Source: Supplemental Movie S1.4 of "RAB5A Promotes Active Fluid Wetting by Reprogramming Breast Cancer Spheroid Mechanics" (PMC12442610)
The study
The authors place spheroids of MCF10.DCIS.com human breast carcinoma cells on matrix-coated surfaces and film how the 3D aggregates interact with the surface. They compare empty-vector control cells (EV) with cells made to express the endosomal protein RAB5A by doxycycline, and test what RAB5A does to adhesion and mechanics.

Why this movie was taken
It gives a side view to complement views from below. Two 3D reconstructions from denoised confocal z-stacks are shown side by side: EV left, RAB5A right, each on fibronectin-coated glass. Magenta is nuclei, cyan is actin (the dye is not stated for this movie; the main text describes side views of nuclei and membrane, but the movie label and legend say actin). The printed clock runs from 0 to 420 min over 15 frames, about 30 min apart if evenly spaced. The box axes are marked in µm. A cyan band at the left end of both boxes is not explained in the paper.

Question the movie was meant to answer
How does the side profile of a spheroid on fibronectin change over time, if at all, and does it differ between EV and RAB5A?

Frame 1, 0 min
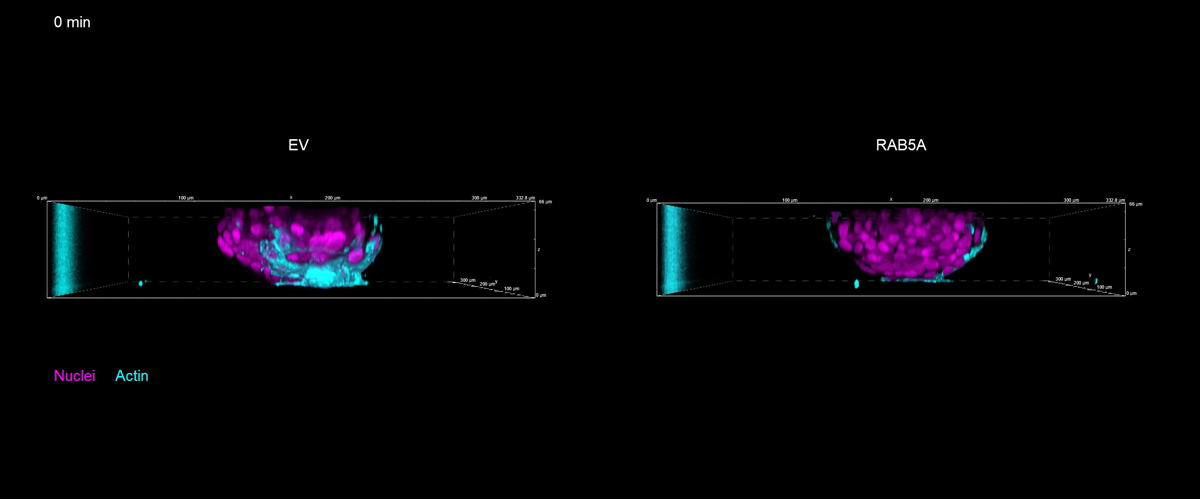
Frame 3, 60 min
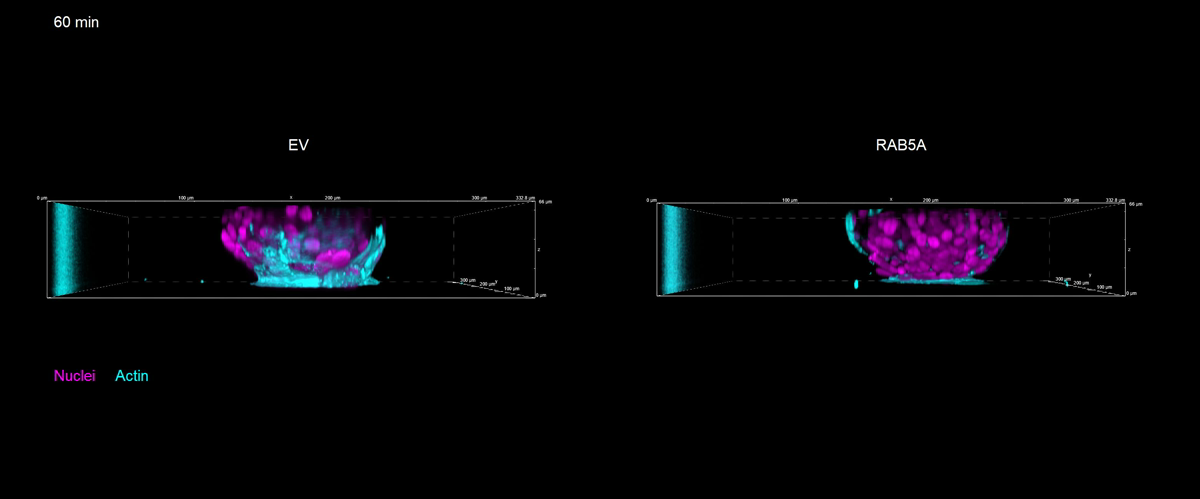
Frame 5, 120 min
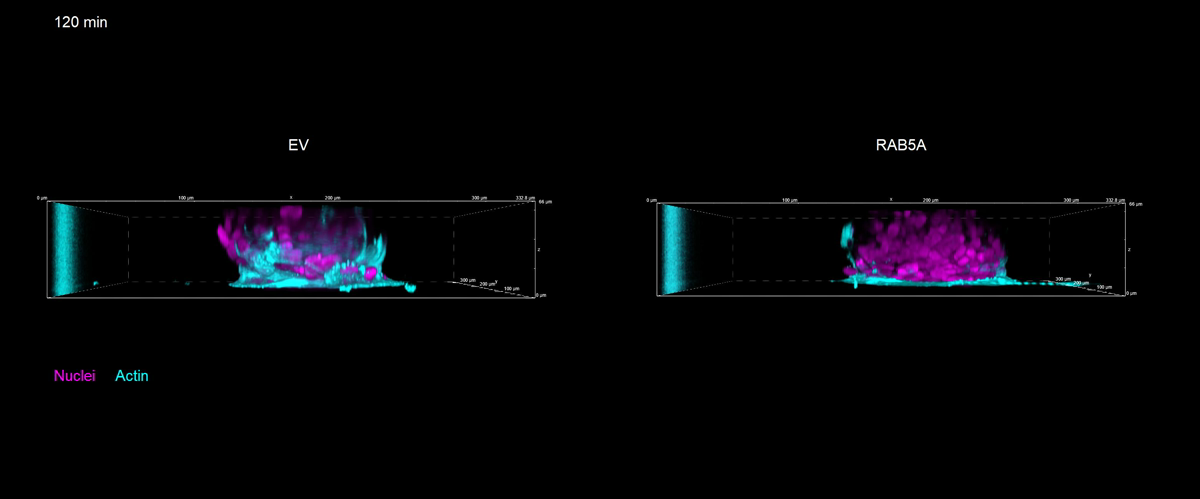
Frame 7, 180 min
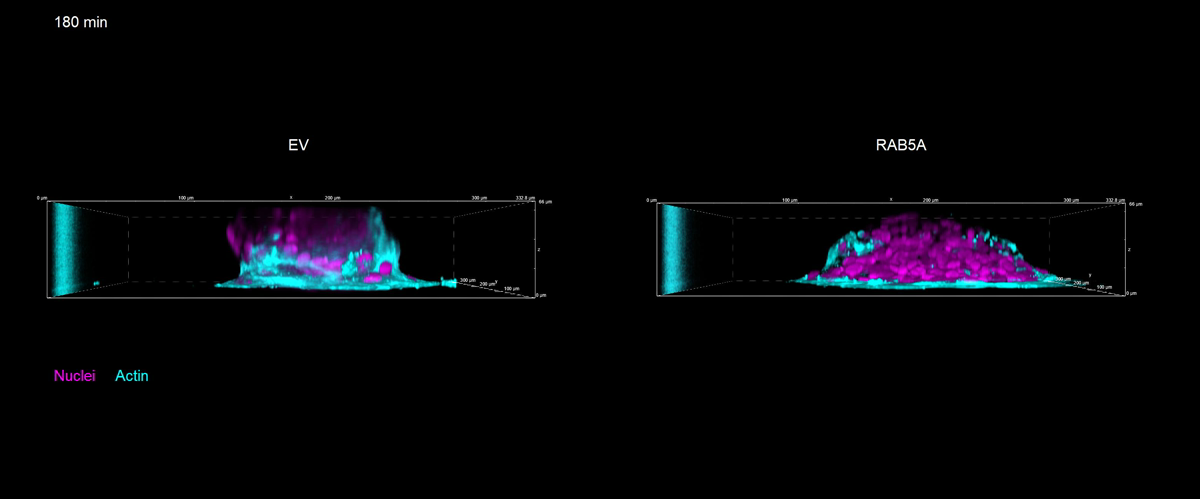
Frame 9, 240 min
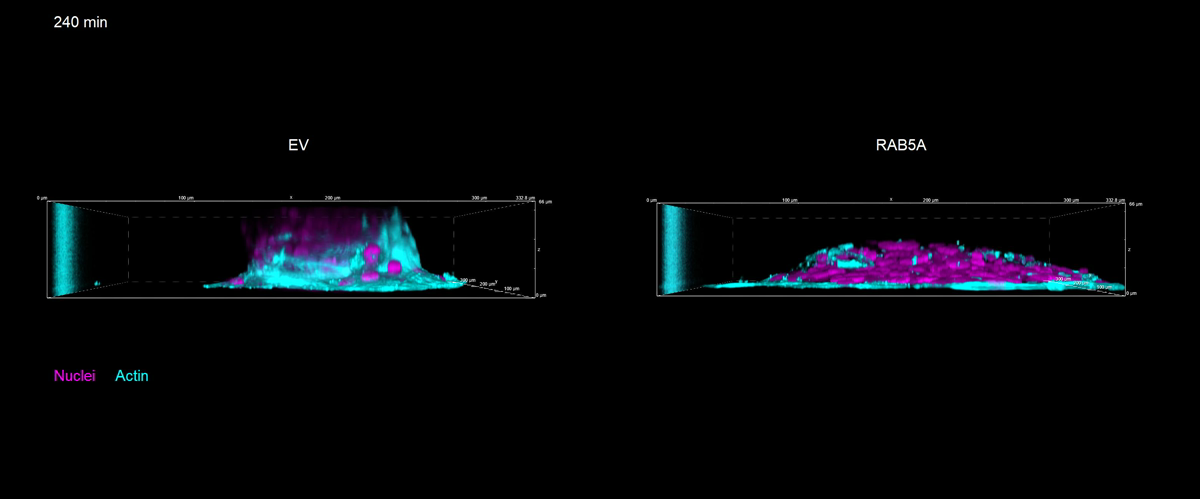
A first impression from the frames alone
The apparent late start of RAB5A collapse may be partly an imaging-ceiling effect, with the hidden top sinking before 120 min. Seen: the RAB5A body is about 130 µm wide and touches the roughly 60 µm ceiling until about 120 min. By 180 min the whole dome fits under the ceiling on a foot of about 225 µm. Inference: if the aggregate began near-spherical, its top lay far above the imaged depth. A body still only about 130 µm wide with near-vertical flanks at 120 min would, at constant volume, already have lost a large part of its height. If so, the order 'foot first, body later' in my notes is not established: bulk flow may start with foot growth and be hidden. This would replace a trigger or threshold model with continuous wetting.

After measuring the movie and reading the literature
Clipped imaging hides when the spheroid starts sinking
In the one RAB5A spheroid filmed from the side, the picture cuts off the upper part of the cell ball for the first two and a half to three hours, so the movie cannot show when its top starts to sink; indirect measures give none to modest sinking before 120 min, and do not settle it.

What cannot be tested comes first. When the crown of a RAB5A spheroid starts to sink needs full-height imaging, which no opened movie gives, and my substitute, a constant-volume reconstruction, only partly works: no single starting volume fits every frame, and the EV control breaks it (1.72 million µm3 visible while still clipped, against 1.60 for a 145 µm sphere).

What is seen, in 1 of 1 side-view RAB5A spheroid: the 66 µm box cuts the body flat in all 6 frames from 0 to 150 min. At 180 min the peak is level with the roof; at 210 min it is clearly inside at about 52 µm, falling to 35 µm by 300 min. At 0 min the cut (134 µm) is nearly as wide as the body's maximum (140 µm), and more material enters view later (all signal 2.6-fold, nuclei 1.8-fold by 210 min). The spheroid therefore stood well above the roof, and the movie cannot establish that the foot moves before the crown.

The stronger claim, that much height was lost before 120 min, is not supported. Nuclear volume in view is flat to 120 min, the body stays wide, and a thin foot costs little volume. A cap model gives a 10-22% loss by 120 min; excluding the foot it gives none. Both are rough.

There is weak evidence of earlier motion. The upper edge of a left-flank membrane patch goes from at least 62 µm (30-60 min) to 58-60 at 90 and 50-53 at 120 min, pauses at about 53 at 150, then sinks further. Its centre moves only 4 µm by 120 min, and its identity is unproven.

Phase movies, not limited by a z-ceiling, read wall steepness indirectly. In 2 of 2 spreading RAB5A phase spheroids the foot grows before the bright wall is lost: by about 150 min on fibronectin (S2.1) and about 100 min on collagen (S2.2). Against a resting body, the S2.1 bright core doubles meanwhile, and brightfield S1.1 flattens from the start. EV keeps its wall for hours; the laminin RAB5A spheroids stay round. A saturated halo cannot separate gradual from abrupt sinking.

The nearest paper opened is the source. It already reports near-linear area growth and a falling aspect ratio, nuclei moving at about 26 µm/h from the start, and Brillouin slices whose RAB5A crest is also out of frame at 0 min. Fig S1e, which shows this experiment, could not be opened; Figs 2-4 were not viewed. What is left is a caveat about the display. Cause, and trigger versus continuous wetting, remain untested.

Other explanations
1. Large hidden sinking before 120 min (strong form of the finding), about 12%. For: volume in view grows, flank patch edge moves. Against: nuclear volume flat, width unchanged, cap model loss 10-22% or nil. The first reader's step 'a 130 µm body at 120 min must have lost much height' does not follow, since a thin foot needs little volume.
2. Crest constant until about 120 min, then abrupt fall, about 18%. For: nuclear volume flat to 120 min; foot-excluded model shows no loss; in S2.1 bright-core area drops from 20,948 px (120 min) to 3,025 (150) after the footprint grew steadily from 16,339 to 51,129. Against: that bright core itself doubled from 9,759 px over 0-120 min, so the body was not unchanged; the halo is saturated and thresholded, so gradual change can look sudden; S1.1 has no long lag.
3. Start little taller than the ceiling, about 5%. Against: cut as wide as the equator; more material enters view later.
4. Threshold, dimming or perspective alone: cannot make a fixed flat ceiling. It does change frame 4-6 top widths; frame 5 at threshold 45 falls to 0.77 against 1.01 at threshold 30.

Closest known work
PMC12442610 (source, opened by passages): nearest. Same system, continuous area growth and falling aspect ratio; what is left is only the caveat that the crest is out of view until 150-180 min in Movie S1.4.
PMC11908352 (opened by keyword only): same cell line, IRSp53 depletion and active wetting; no crest-height time course in the passages returned.
PMC5691206 (abstract only): monolayer spreads around a cell aggregate; different question.
PMC9468677 (abstract only): magnetic flattening of aggregates, not spontaneous wetting.
Other aggregate-wetting work is recalled only; my searches did not return it.

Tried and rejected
A first width measurement with a misplaced crop was discarded. One-threshold volume was replaced by three thresholds and two channels. Constant-volume crest heights are kept only as a rough range because no V0 fits all frames and EV fails the check. The right-flank patch is not the same object between frames and was dropped. Left-patch means in frames 5-6 merge with basal signal, so the upper edge was used. S2.3 counts are unusable because other spheroids drift in. Bottom-view areas reach the field edge from about 210 min. Nuclear flow tracking was not tried: 30 min steps are too coarse.

